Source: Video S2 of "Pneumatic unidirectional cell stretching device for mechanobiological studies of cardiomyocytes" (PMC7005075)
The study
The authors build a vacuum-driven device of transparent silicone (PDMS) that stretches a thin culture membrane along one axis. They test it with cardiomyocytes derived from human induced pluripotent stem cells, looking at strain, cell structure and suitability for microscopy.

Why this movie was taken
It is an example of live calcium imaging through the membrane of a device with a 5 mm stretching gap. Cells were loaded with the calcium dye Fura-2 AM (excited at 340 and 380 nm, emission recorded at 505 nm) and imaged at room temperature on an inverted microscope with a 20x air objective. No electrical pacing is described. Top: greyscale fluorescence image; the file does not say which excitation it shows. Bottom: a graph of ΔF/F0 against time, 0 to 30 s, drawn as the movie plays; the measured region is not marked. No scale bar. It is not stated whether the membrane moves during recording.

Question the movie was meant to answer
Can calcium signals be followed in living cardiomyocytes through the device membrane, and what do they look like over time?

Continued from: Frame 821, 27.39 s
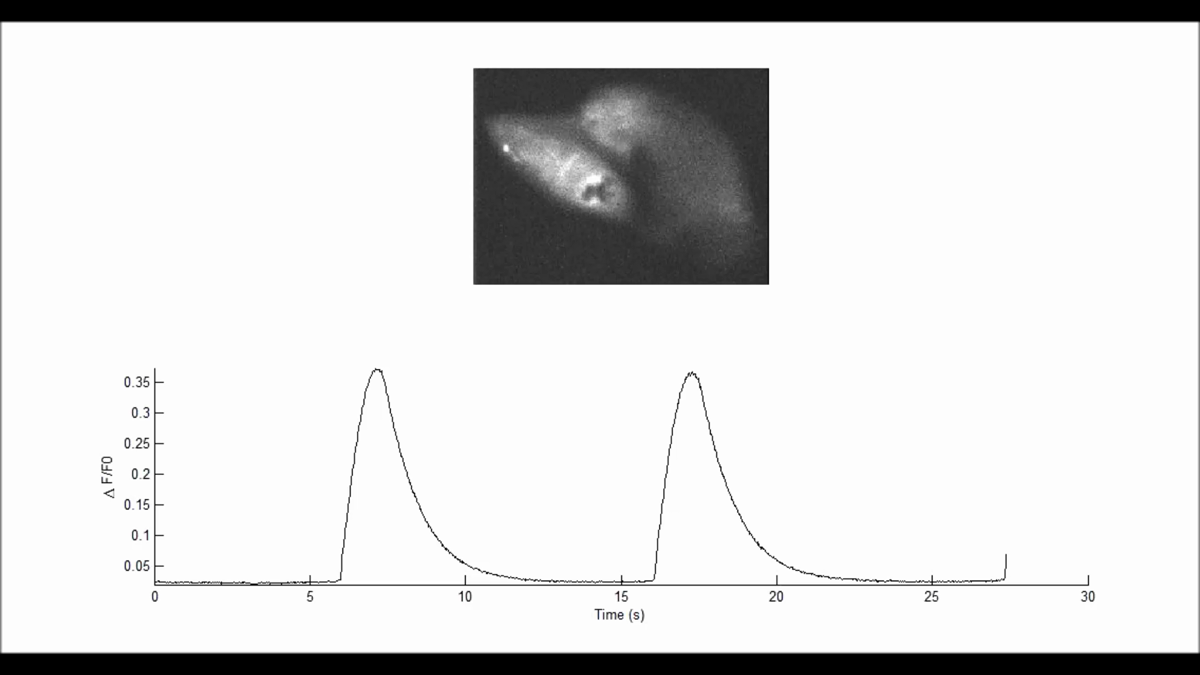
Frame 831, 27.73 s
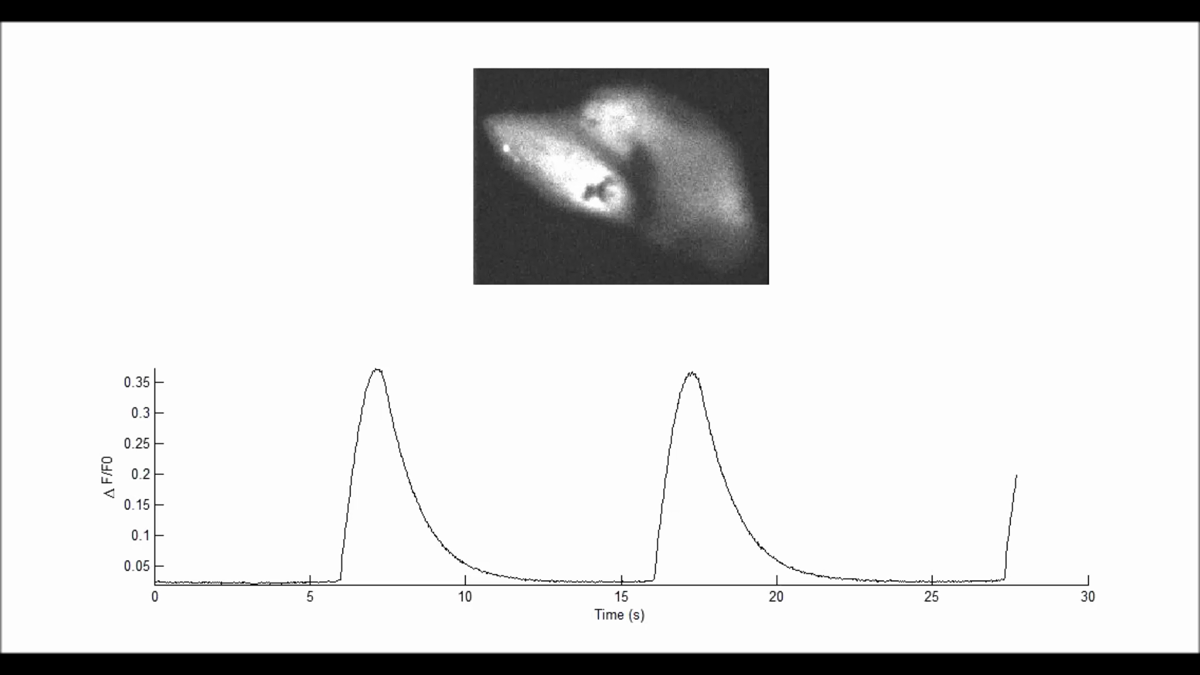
The cells are in the main release phase of a third transient, and calcium is still entering the cytoplasm faster than it is cleared. ΔF/F0 climbs from 0.07 to about 0.20 without a visible peak, at about 0.4 per second, close to both earlier upstrokes. In the arch-shaped neighbour, which dominates the trace, the extra 1.3 s of rest has not clearly steepened the rise, so its stores and release channels had probably largely recovered by 10 s.

The spindle-shaped cell behaves differently. Its thick middle needs about 0.3 s to come within a tenth of display white, against about 0.1 s in the first transient and 0.2 s in the second, and its tapered half also reaches slightly less by 0.4 s. Its release has probably become weaker or less synchronous, as a less loaded store or ryanodine receptors still recovering would allow; its higher resting signal shows it started from a different state.

Fura-2 still starts rising everywhere together, again favouring electrical triggering, and the far region trails as before. The dye-excluding pocket again reshapes and appears slightly farther from the fixed bright spot. Simple shortening should draw them together, so glare from the brighter cytoplasm on that side is likelier, though local pull remains possible.

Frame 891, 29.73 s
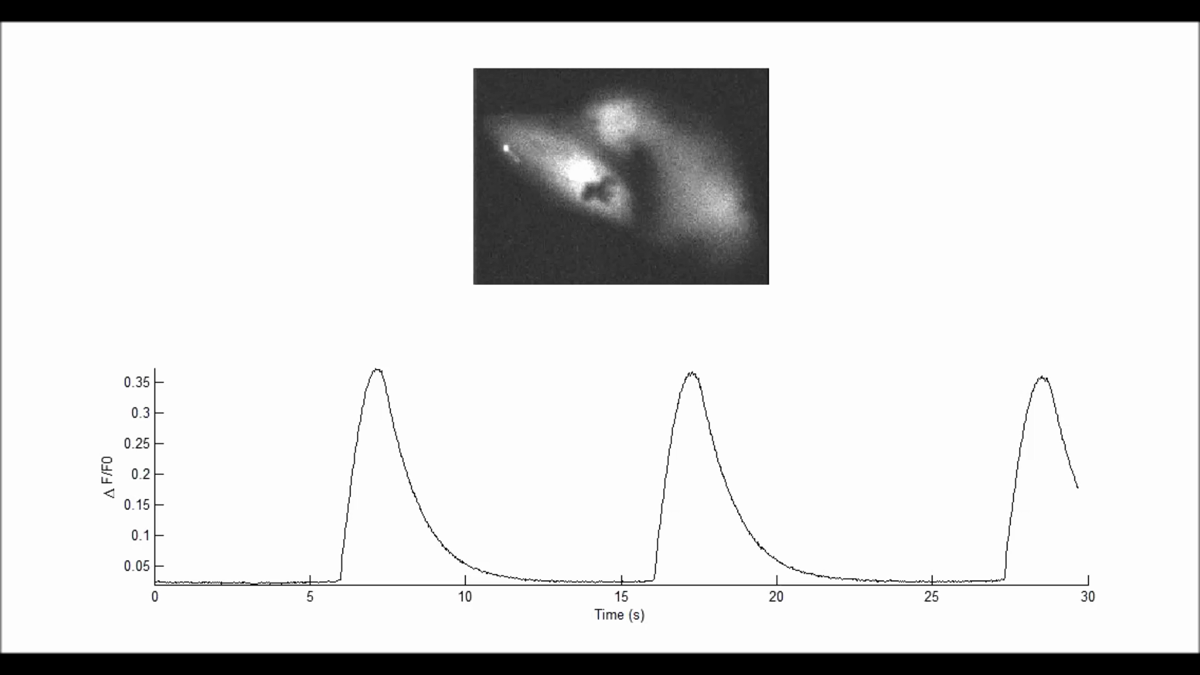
The cells finish a third release and switch to net calcium removal. ΔF/F0 peaks near 0.36 at about 28.5 s, again some 1.2 s after onset, then falls to about 0.175. The excess above rest drops by about a quarter per third of a second, a time constant near 1.1 to 1.2 s, so clearance in the arch-shaped neighbour, probably by SERCA and the sodium-calcium exchanger, has nearly kept its pace. The peaks, roughly 0.37, 0.365 and 0.36, slip slightly despite the longer last rest. Slightly smaller release or slow dye loss could explain this, but the difference is only a few percent.

The spindle-shaped cell again dims first in its tapered half, yet its recovery remains as slow as after the second transient: just over 2 s after onset its signal is about a quarter to a third higher than in the first cycle, while the arch matches. The slowing has therefore persisted for two cycles without clearly growing. The far region stays bright until about 29.06 s, so its late peak is reproducible. The likely nuclear patch again persists, the bright spot stays fixed, and no whole-cell shortening appears.

Spontaneous calcium cycles are therefore readable through the device, but one ΔF/F0 trace cannot give absolute calcium or reveal this difference between cells.

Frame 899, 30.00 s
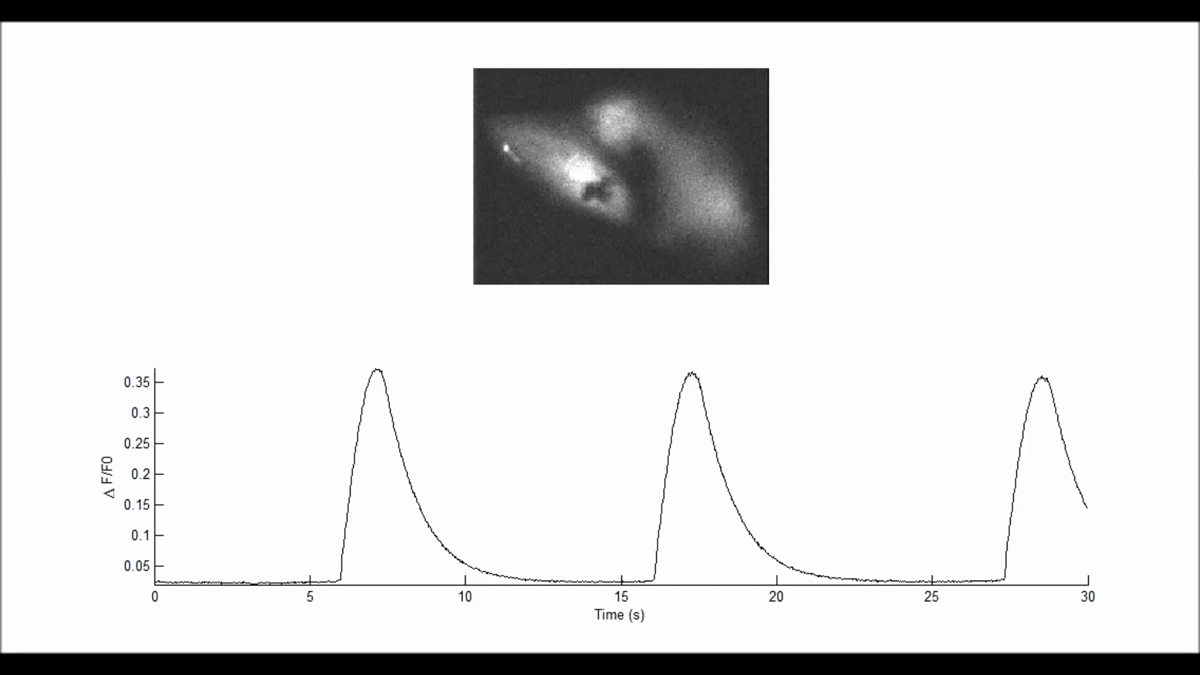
The cells are still clearing their third calcium load when the recording ends. ΔF/F0 falls from about 0.175 to 0.145, and the excess above rest shrinks with a time constant near 1.2 s, within reading error of the earlier recoveries. Removal in the arch-shaped neighbour, probably by SERCA and the sodium-calcium exchanger, therefore remains steady, but this cycle's return to diastole is not recorded.

The spindle-shaped cell's cytoplasm fades around its rounded central patch, but about 2.6 s after onset cytoplasm and patch both hold roughly a third to two fifths more signal than at that point of the first cycle, as they did in the second. The cell's slower removal thus persists to the end. A nucleus losing calcium more slowly remains likely, though thick cytoplasm could look the same. The far region now dims too, so all the cells are in net removal. The bright spot and pocket hold their positions, leaving contraction undemonstrated.

Across 30 s, the group produced three transients without described pacing, about 10 and 11.3 s apart. Their shared abrupt onsets favour electrical triggering, but without voltage recording the pacemaker and the coupling remain inferred.

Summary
These iPSC-derived cardiomyocytes alternate long rests with shared calcium transients. During rest ΔF/F0 stays near 0.02, but the spindle-shaped cell flashes locally, probably through small ryanodine-receptor releases. Over the last 1 to 2 s its calcium climbs slowly, and its rounded neighbour's climbs too. Near 6 s the spindle cell, neighbour and far region all jump within 0.07 s, probably through an action potential, L-type entry and ryanodine-receptor release. ΔF/F0 peaks near 0.37 at 7.1 s, then falls with a time constant near 1.1 s as SERCA and the sodium-calcium exchanger probably clear the load.

The cycle repeats from about 16.1 s (peak about 0.365) and 27.35 s (about 0.36); the third recovery is still under way at 30 s. The arch-shaped neighbour repeats itself closely, its far side always rising more slowly. The spindle cell recovers more slowly after the second and third transients. No pacing is described, so the rhythm is probably spontaneous. Contraction remains undemonstrated.

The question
The movie clearly shows that calcium signals can be followed through the membrane. Resting cells (0.00, 23.39 s) differ plainly from activated ones (6.41, 16.50 s), while the background stays dark. Even brief local flashes are resolved. The trace shows two complete transients and a third cut short: abrupt onset, about 1.2 s to peak, slower near-exponential decay, and intervals of about 10 and 11.3 s.

The trace answers only partly what individual cells do. Its region is unmarked, and its time course matches the arch-shaped neighbour, so it hides the spindle cell's faster first recovery and later slowing. Brightening implies 340 nm excitation if it reports calcium; a single ΔF/F0 trace gives no absolute calcium. Calcium handling during stretch is not shown.

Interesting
First, local flashes recur at the same sites in the resting spindle cell (1.0, 4.74, 12.96 s), and a slow calcium rise precedes every transient (5.95, 16.04, 27.19 s). Site reuse is typical of sparks in iPSC-derived cardiomyocytes (PMC3567046), and in pacemaker cells late-diastolic releases speed firing through the sodium-calcium exchanger (PMC5562330). Confidence is high that both happen, but low that they set the rhythm: flashes were fewest before the third transient. Voltage dye with ryanodine, exchanger block or pacemaker-current block would test it.

Second, the spindle cell clears calcium more slowly after its second transient (19.58 s), and its resting signal settles about 20 to 25% higher (23.39 s), while the arch is unchanged. The third recovery is equally slow. Confidence is high for the change and moderate for raised calcium. Weaker SERCA, a leakier store, or damage from light or dye could explain it. Per-cell 340/380 ratios, caffeine to measure store content, and lower light exposure would separate these.

Third, a rounded patch beside the dye-excluding pocket stays bright as the surrounding cytoplasm dims (8.02, 19.58, 30.00 s), and its delay grows when the cell's recovery slows. It may be a nucleus, which loses calcium more slowly than cytoplasm (PMC10046765); this could matter for calcium-dependent transcription. Confidence is moderate, since thick cytoplasm or extra dye could look similar. A nuclear stain, confocal imaging and a nucleus-targeted calcium sensor would decide.

